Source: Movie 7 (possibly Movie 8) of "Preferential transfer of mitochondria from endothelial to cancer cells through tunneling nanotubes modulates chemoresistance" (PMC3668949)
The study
The authors culture cancer cells with stromal cells (endothelial or mesenchymal) and ask whether thin membrane bridges called tunneling nanotubes connect them and whether material passes between cells.

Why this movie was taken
It is a live confocal time-lapse of MCF7 breast cancer cells co-cultured with eGFP-expressing endothelial cells (E4+ECs). Red is WGA Alexa Fluor 594, a membrane label. By the Movie 7 caption green is eGFP from the endothelial cells; if this is Movie 8, green is MitoTracker Deep Red loaded into them before co-culture. The large view shows green only; two insets, joined by yellow arrows to a white box, show red (top) and green (bottom). Clock 0 to 01:28:19, read as h:min:s; no scale bar.

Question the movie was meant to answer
Does green-labelled material change position over time relative to the membrane-labelled structures in the boxed region, and if so, how?

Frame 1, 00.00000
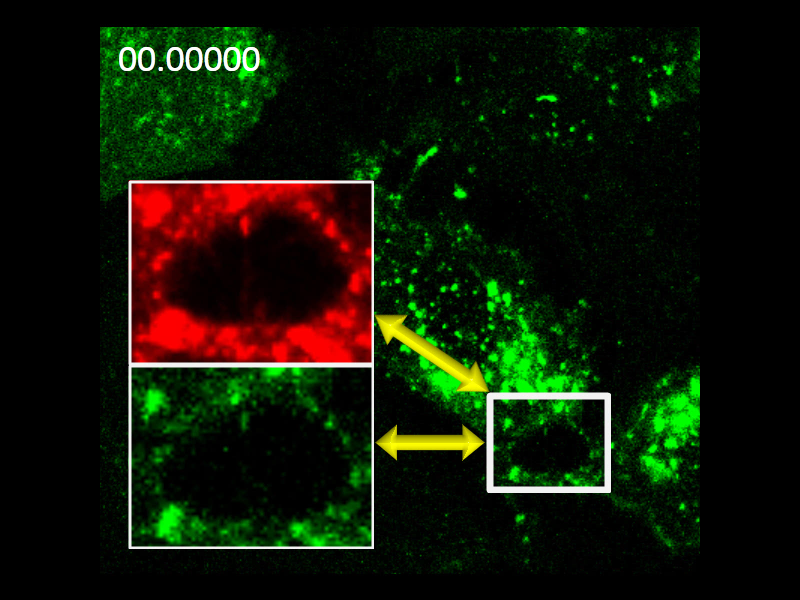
MCF7 breast cancer cells and endothelial cells share this dish, and the experiment asks whether membrane bridges carry endothelial material between them. In other cell pairs, tunneling nanotubes are thin, usually actin-based tubes that can carry vesicles and sometimes mitochondria. WGA binds surface sugars on living cells and is then endocytosed, so it marks both plasma membrane and internal vesicles.

The cell at the upper left holds a weak diffuse haze, while the central cells and the one at the right carry dense puncta. In the authors' other movies, eGFP fills endothelial cells evenly, including the nucleus, so these puncta look unlike free eGFP. MitoTracker is likelier, since the same images are also issued as Movie 8 under that caption, but endosomes showing WGA bleed-through would look similar. Cell identity is therefore unsettled.

In the boxed region, WGA-rich vesicles crowd around an oval space nearly empty of both labels. A faint WGA strand spans it, with a brighter bulge at its upper end where weak green-channel signal also sits. The strand may be a nanotube crossing a gap between cells, but the space could also be a nucleus, making the strand a nuclear fold or overlying membrane. Several large vesicle clusters appear in both channels, through shared compartments or spectral bleed-through. Cargo may be poised at the strand's end, but one frame cannot show transport; movement along the strand would.

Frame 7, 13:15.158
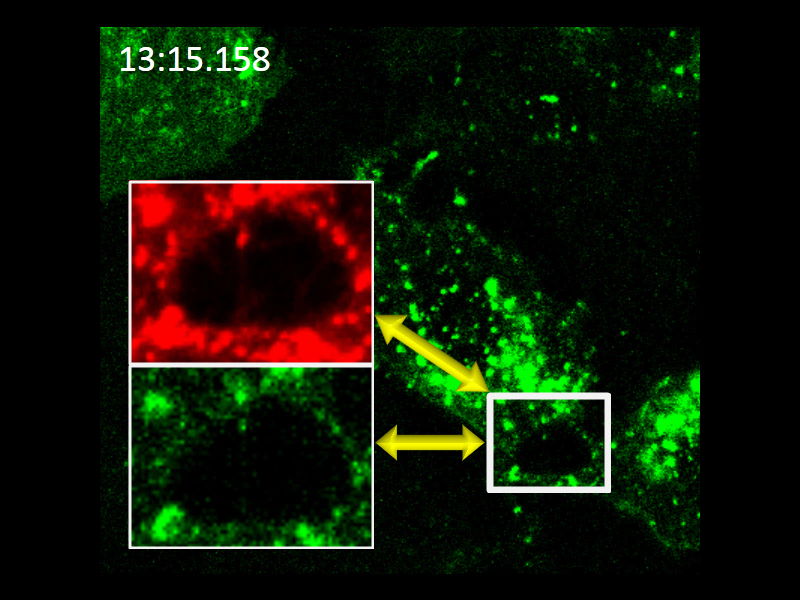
The WGA-labelled bulge has begun to creep down the strand, by roughly a seventh of its visible length. It barely moves over the first 4 min, then advances in each of the next two scans, and no longer sits hard against the vesicle-rich rim. The weak green-channel signal there contracts from a short streak into a compact spot near the bulge, which fits a shared vesicle, though bleed-through could give the same pairing.

This pace does not identify the engine. Motors run at around a micrometre per second on open tracks, yet mitochondria driven by kinesin through membrane nanotubes between heart cells averaged only about 17.5 nm/s [PMC5833423]. Slow or stop-and-go motor transport, tethered cargo, and membrane or actin flow along the strand all remain possible.

The surroundings are also shifting: WGA-labelled material encroaches on the left end of the oval space, and some rim vesicles shift slightly. Part of the bulge's displacement may therefore be cell deformation. Faint oblique lines now cross the right side of the space, which could be more thin strands or wrinkles over a nucleus, so a nanotube remains unproven. The bulge has not crossed, and no transfer between cells is visible.

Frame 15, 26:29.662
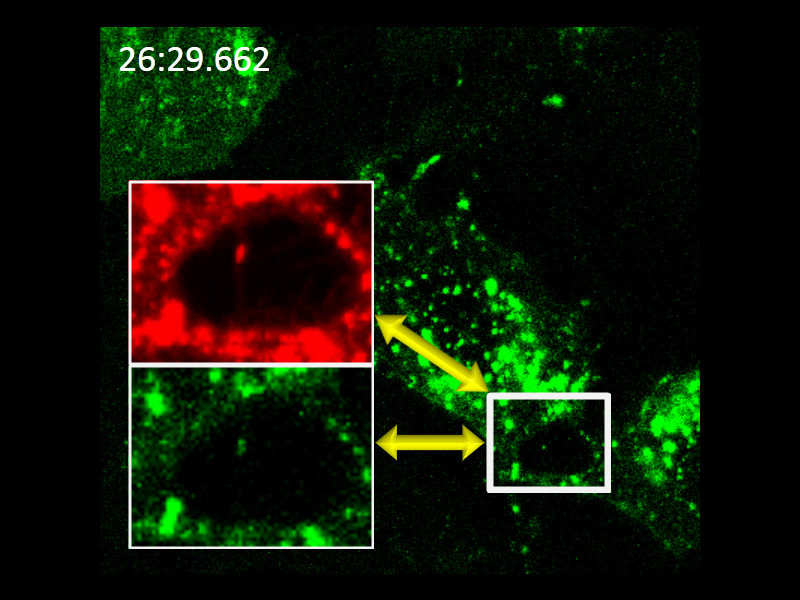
The WGA-labelled bulge keeps moving along the strand, now fully detached from the vesicle-rich rim and further toward the opposite side. It advances by about another seventh of the strand's length, in two small steps. No further step shows at the end, though the insets do not update exactly with the clock, so a pause is uncertain. The weak green-channel spot shifts the same way beside it, as expected if one vesicle carries both labels; bleed-through would also travel with the bulge.

The surrounding rim moves much less, and the space is not narrowing further, so cell deformation explains the displacement less well. Continued one-way progress could reflect intermittent motor transport or drift with membrane or actin flow. The strand persists on the far side of the bulge, so the cargo has not crossed. Nothing yet shows that the strand joins two cells: a vesicle moving over or under a nucleus could look similar.

Far from the box, a group of some fifteen green-channel puncta at the upper right disappears between two scans, 13:15 and 17:40. A bright rod and a compact body near them stay sharp, so a field-wide focus loss is unlikely. That cell's thin margin probably retracted or lifted out of the plane.

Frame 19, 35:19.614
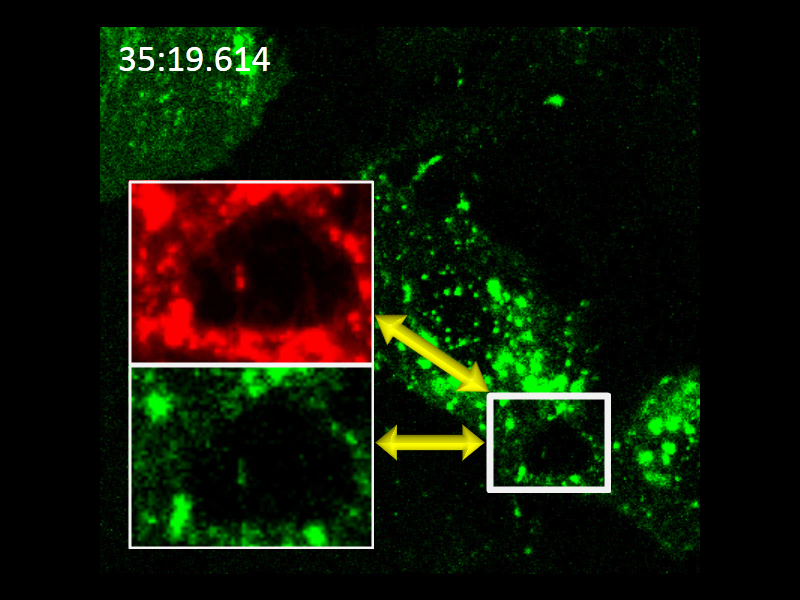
The WGA-labelled cargo makes its fastest progress so far along the strand and is now about midway across. Its brightest part gains nearly a third of the strand's length in two steps, and its centre about a quarter. It first rounds into a compact spot, then draws out into two closely spaced beads along the strand. The green-channel signal follows, from a dot to a fainter streak. The cargo is probably a deformable vesicle or membrane tubule pulled lengthwise, or two vesicles in file, though movement during a scan could also stretch it.

Vesicle-rich cytoplasm again pushes in from the left and upper left, moving the left end of the space inward by several percent of its length. Yet the strand barely shifts sideways, so this deformation does not readily explain the cargo's advance. The strand is also not simply riding with the oval's outline, which would be less expected of a fold fixed to a nucleus. Motor transport or membrane flow remains likelier.

The faint WGA lines right of the cargo are now clearer and steeper, as expected of several strands or of folds over a deforming nucleus. The cargo has not reached the far side, so transfer is unproven.

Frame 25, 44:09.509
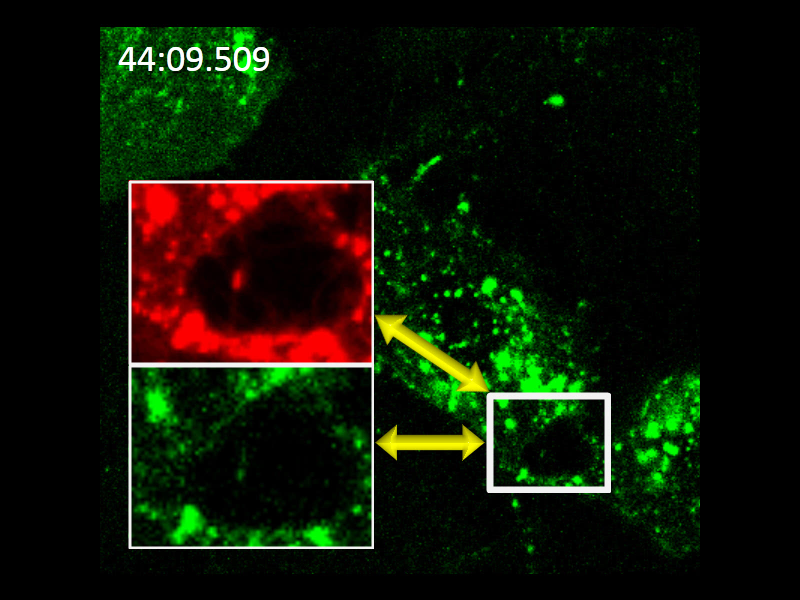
The WGA-labelled cargo has nearly stalled midway along the strand. Its two beads close up into one short, tilted body, the trailing bead fading into the leading one, so its centre shifts by only a few percent of the strand's length. Two vesicles may have fused or overlapped, or a stretched membrane tubule may have recoiled. The weak green-channel streak stays beside it. A pause after earlier steps fits stop-and-go transport better than steady membrane flow, though a snag would look the same.

The strand is clearer on both sides of the cargo but now bows slightly, and the WGA lines farther right have become curved arcs. Nanotubes under tension usually run straight, so the arcs favour folds or membrane around a nucleus or vacuole, and weaken the bridge reading. WGA-labelled cytoplasm also advances over the space's upper left.

A fine green-channel line now runs along that upper-left border, possibly a tubule, a mitochondrion or a cell edge. It does not follow the cargo's strand, and no transfer is visible.

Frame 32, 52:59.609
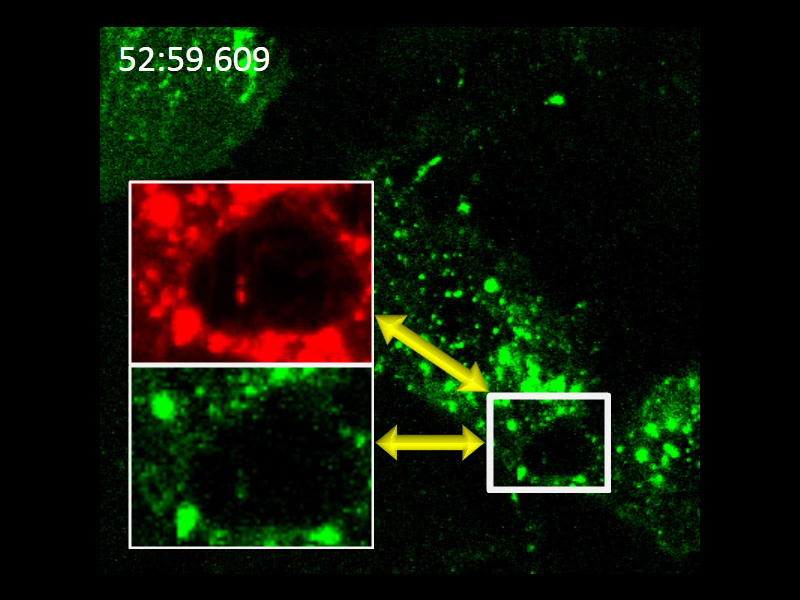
The WGA-labelled cargo has resumed its one-way travel after the near-stall, so any snag was temporary. Its leading part advances by about a seventh of the strand's length in two small steps, and the cargo now lies past the midpoint. In the second step its short, tilted body reopens into two beads in file, the leading one brighter. This argues against the fusion I suggested: two linked vesicles, or one membrane tubule that stretches and recoils as it is pulled, fit better. The faint green-channel signal again shifts with it, but is too weak to exclude bleed-through.

The strand behind the cargo has straightened, as if tension rose, though a membrane fold could also tighten. The curved WGA arcs nearest the right end have gone, while another curved line now crosses the upper part of the space. These lines therefore rearrange within minutes, whereas the strand carrying the cargo persists, so it may be a steadier structure than the folds around it. That does not make it a bridge.

The fine green-channel line broke into scattered puncta almost at once, so it was probably not a stable tubule. The cargo still has not reached the far rim, and no transfer is visible.

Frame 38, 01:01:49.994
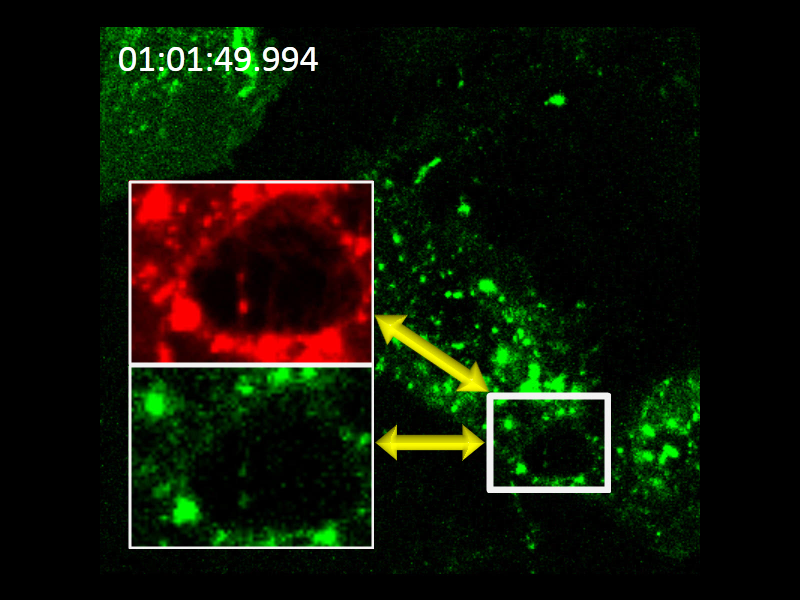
The WGA-labelled cargo is separating into two bodies while its leading part keeps travelling. In the first step the gap between the beads roughly doubles: the brighter leading bead advances, while the trailing bead ends up slightly farther back, partly because nearby rim vesicles shift that way too. Both beads then advance together at nearly constant spacing, so the leader gains about a tenth of the strand's length overall. Two separately moving vesicles now fit better than one recoiling tubule, though a thin membrane tether could still join them along the visible strand.

The green-channel signal also resolves into two faint spots, so both bodies probably carry it, or bleed into it.

Fainter WGA lines have returned farther right, so folds over a nucleus remain possible. Outside the box, a fine green-channel process below the cell becomes more continuous, probably a thin protrusion or retraction fibre. The leader is nearing the far rim but has not reached it; no transfer is visible.

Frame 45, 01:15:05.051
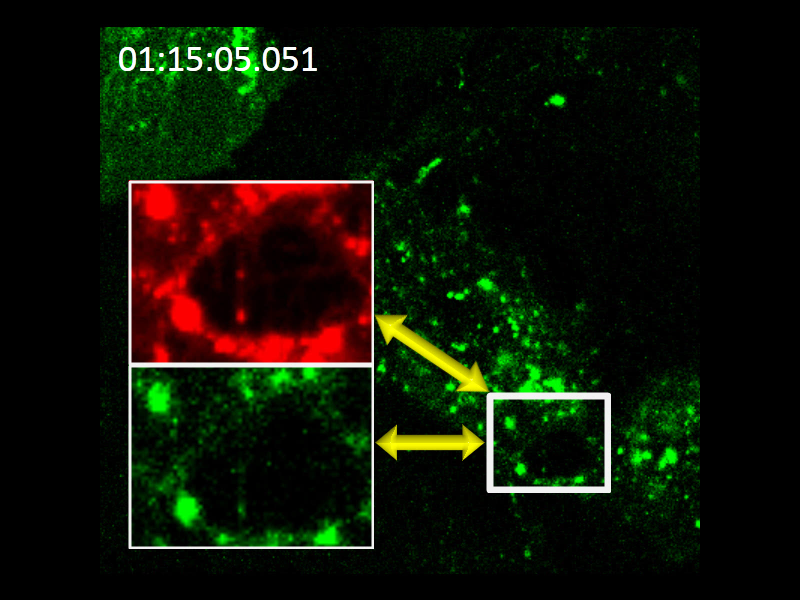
The leading WGA-labelled body continues alone toward the far rim while the trailing one stays put, so the two no longer behave as a linked pair. The leader gains about a tenth of the strand's length in two steps, the second smaller, and the gap between them widens by about a third. Separate vesicles, one moving and one paused or tethered, now fit best; a membrane tubule being drawn out along the strand remains possible. Faint green-channel signal still accompanies both, too weak to rule out bleed-through.

Within the oval space, WGA now shows a dim ring around a darker patch, plus faint lines running alongside and across the strand. This favours membrane or a vacuole lying over or inside one cell rather than an empty gap between two, although a slight focus change could also reveal it. Green-channel puncta in the neighbouring cell dim by about a fifth, continuing a slow decline already under way, while the upper-left cell's haze holds steady. Uniform bleaching fits poorly; fading of the puncta's own label, or their gradual movement out of the plane, fits better. The leader is close to the rim but still separate, so neither docking nor transfer is visible.

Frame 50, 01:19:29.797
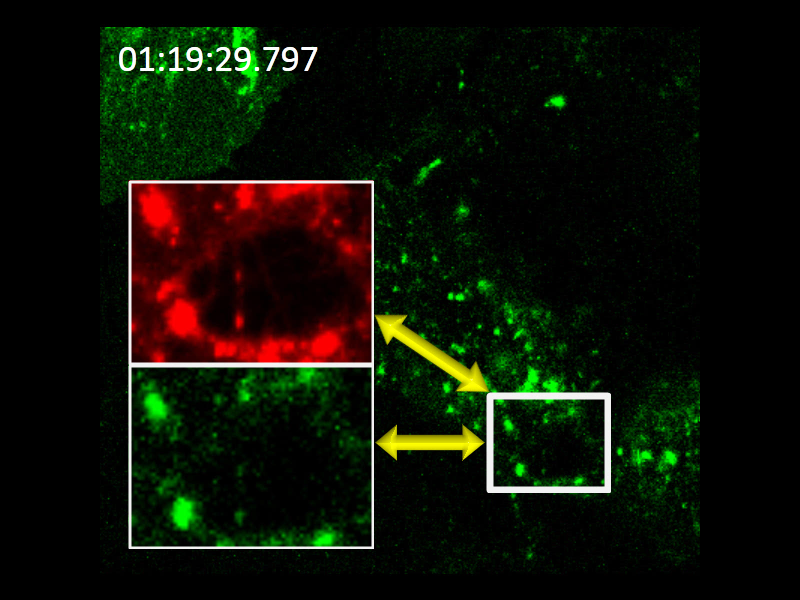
The leading WGA-labelled body has nearly stalled just short of the far rim. It makes one small early step that slightly widens the gap to the trailing body, then both shift a little together. The far rim recedes about as far in the same direction, so the leader's distance to it hardly changes, and cell deformation or drift can explain most of this displacement, unlike the earlier steps. A motor may have paused, or crowded cytoplasm or a tether near the rim may be holding the cargo. A faint green-channel spot still accompanies the leader. The trailing body's signal is barely above background, but puncta and haze across the field have also begun to dim, so this is not evidence of unloading.

The dim ring gives way to several fine WGA lines, some oblique to the strand, and WGA-labelled material intrudes into the space's left end. The vacuole I suggested is therefore less likely. Such a changing meshwork better fits folds or membrane tubules over a nucleus, though several thin processes remain possible. The strand itself stays in place and clear between the two bodies while its neighbours rearrange, so it is probably a steadier structure, whether an overlying tube, a fold or an internal track. The leader has not docked, and no transfer is visible.

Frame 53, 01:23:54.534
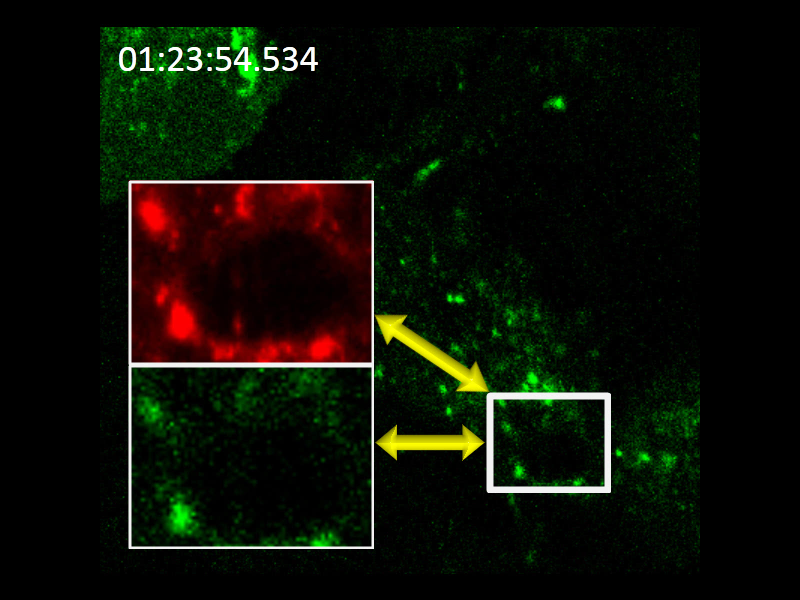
The leading WGA-labelled body has stopped advancing on its own and still sits just short of the far rim. It shifts only slightly, about as far as the large rim vesicles move in the same direction, so the cell is probably carrying it along. A pause or tether near the rim remains plausible.

The leader, the trailing body and the strand all dim together in a single step, and the oblique WGA lines nearly vanish. Puncta in this cell and its neighbour dim too, while the diffuse haze of the upper-left cell holds steady. Loss of focus therefore fits better than cargo delivery, and the leader's lost green-channel spot is not evidence of release.

The strand and oblique lines fade together, so they probably share a shallow layer, leaving a smoother-edged oval that looks more like a nucleus. That favours membrane over one cell, though nanotubes suspended above cells would defocus the same way. No docking or transfer is visible.

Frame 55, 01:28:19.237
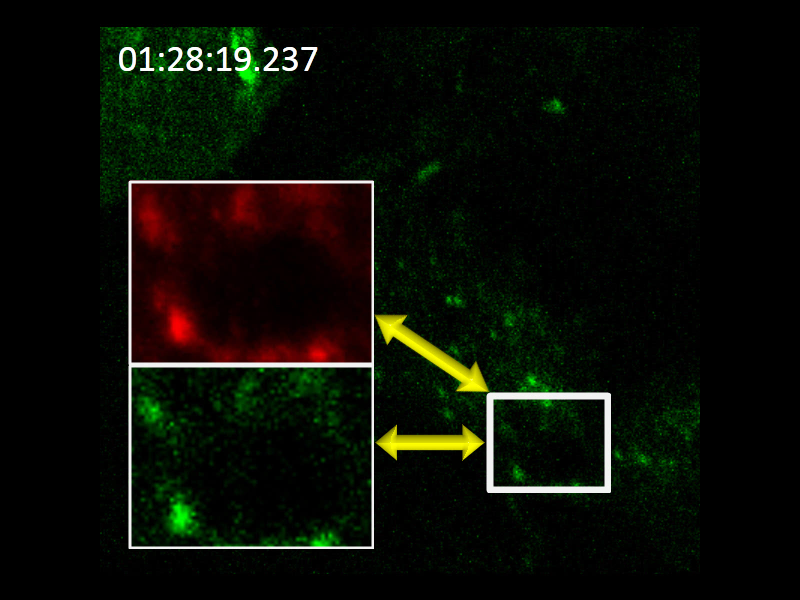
The vesicles and strand have slipped out of the imaged plane, so nothing here shows a new transport step or a delivery. In one change, the trailing body and the strand disappear and the leading WGA-labelled body fades to a barely visible blur about as far from the rim as before, while the large rim vesicles blur and dim with little displacement. Green-channel puncta soften across all the cells, and the upper-left cell's haze now dims by about a quarter. A field-wide focus shift, perhaps with some bleaching, explains this better than fusion with the rim or a broken strand. The green-channel inset has not updated, so it says nothing about the leader's fate.

The oval stays nearly unlabelled without the strand, which still suits a nucleus beneath a thin membrane layer, although a gap between cells would also be dark.

Overall, WGA-labelled cargo moved one way along most of the strand, with a pause near the middle, accompanied by green-channel signal no stronger than its WGA brightness would predict from bleed-through. Motor-driven transport is possible, but slow membrane or actin flow is not excluded. A nanotube joining two cells, and transfer through it, remain unproven.

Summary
Cells sort membrane cargo into vesicles that motors pull along the cytoskeleton; tunneling nanotubes could extend that traffic between cells. Here WGA marks surface membrane and endocytosed vesicles. The second label is endothelial eGFP or, more probably, MitoTracker, because the same images are also issued as the paper's Movie 8 with that caption.

At 0 min a WGA-rich body sits at one end of a faint strand spanning an oval, nearly unlabelled space. It is clear of the rim by about 26 min, moves fastest just afterwards, reaches midway as two beads by 35 min, barely moves until 44 min and lies past the midpoint by 53 min. The beads separate from about 57 min. The leader continues while the trailing bead stays behind, and by 1:19 it has stalled just short of the far rim, which is itself receding. The pause and independent movement allow intermittent motor transport, but slow membrane or actin flow with tethering could do the same. If the oval is nucleus-sized, roughly 15 µm long, the net rate is near 0.1 µm/min. That is slower than mitochondria in heart-cell nanotubes, about 17.5 nm/s or 1 µm/min [PMC5833423], and than actin flow along protrusions, 1–5 µm/min [PMC2518865], so speed does not decide. Surrounding cytoplasm reshapes the oval, but this explains little of the main advance. Focus loss, perhaps with bleaching, hides the strand and nearly all trace of the cargo by 1:28.

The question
Partly answered. Weak green-channel signal does change position, travelling one way along the WGA-labelled strand with the WGA-rich bodies. The frames at 0, 35:19, 52:59 and 1:19:29 show this best: it lies near the starting rim, midway, past midway, then near the far rim. The signal may not be endothelial label, however. Across the boxed region its average strength follows WGA brightness in nearly the same proportion throughout, and the cargo is no stronger than other equally WGA-bright structures, as bleed-through would give. Large rim vesicles shift much less until the end. The movie does not show that the strand joins two cells, that the cargo came from an endothelial cell, or that anything was delivered. The 1:28:19 frame cannot settle its fate, because focus was lost.

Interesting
1. The cargo separates into two bodies that then behave independently (57 min to 1:19). They may be two vesicles with different motor or tether states, or a dividing membrane tubule. Separation is fairly certain, its cause is not. Faster volumetric imaging with Rab or motor markers would test this.

2. Other faint WGA lines around the strand rearrange within minutes, while the strand keeps its place and does not follow the oval's sideways shift. The lines could be folds or tubules over a nucleus; the strand may be a steadier tube, fold or internal track in the same layer. My confidence is moderate. A DNA stain, separate cell-membrane labels, actin and microtubule markers, and z-stacks would decide.

3. In the cell beside the box, a crowded patch of puncta thins into separate rounded bodies by 35 and 53 min, and the signal fades steadily while another cell's diffuse haze changes little. The number of resolved puncta does not clearly fall, so fusion is not shown; label fading, dispersal or vertical movement could produce this. My confidence in any cause is low. LAMP1 and mitochondrial markers in z-stacks, with reduced-light controls, would distinguish these.

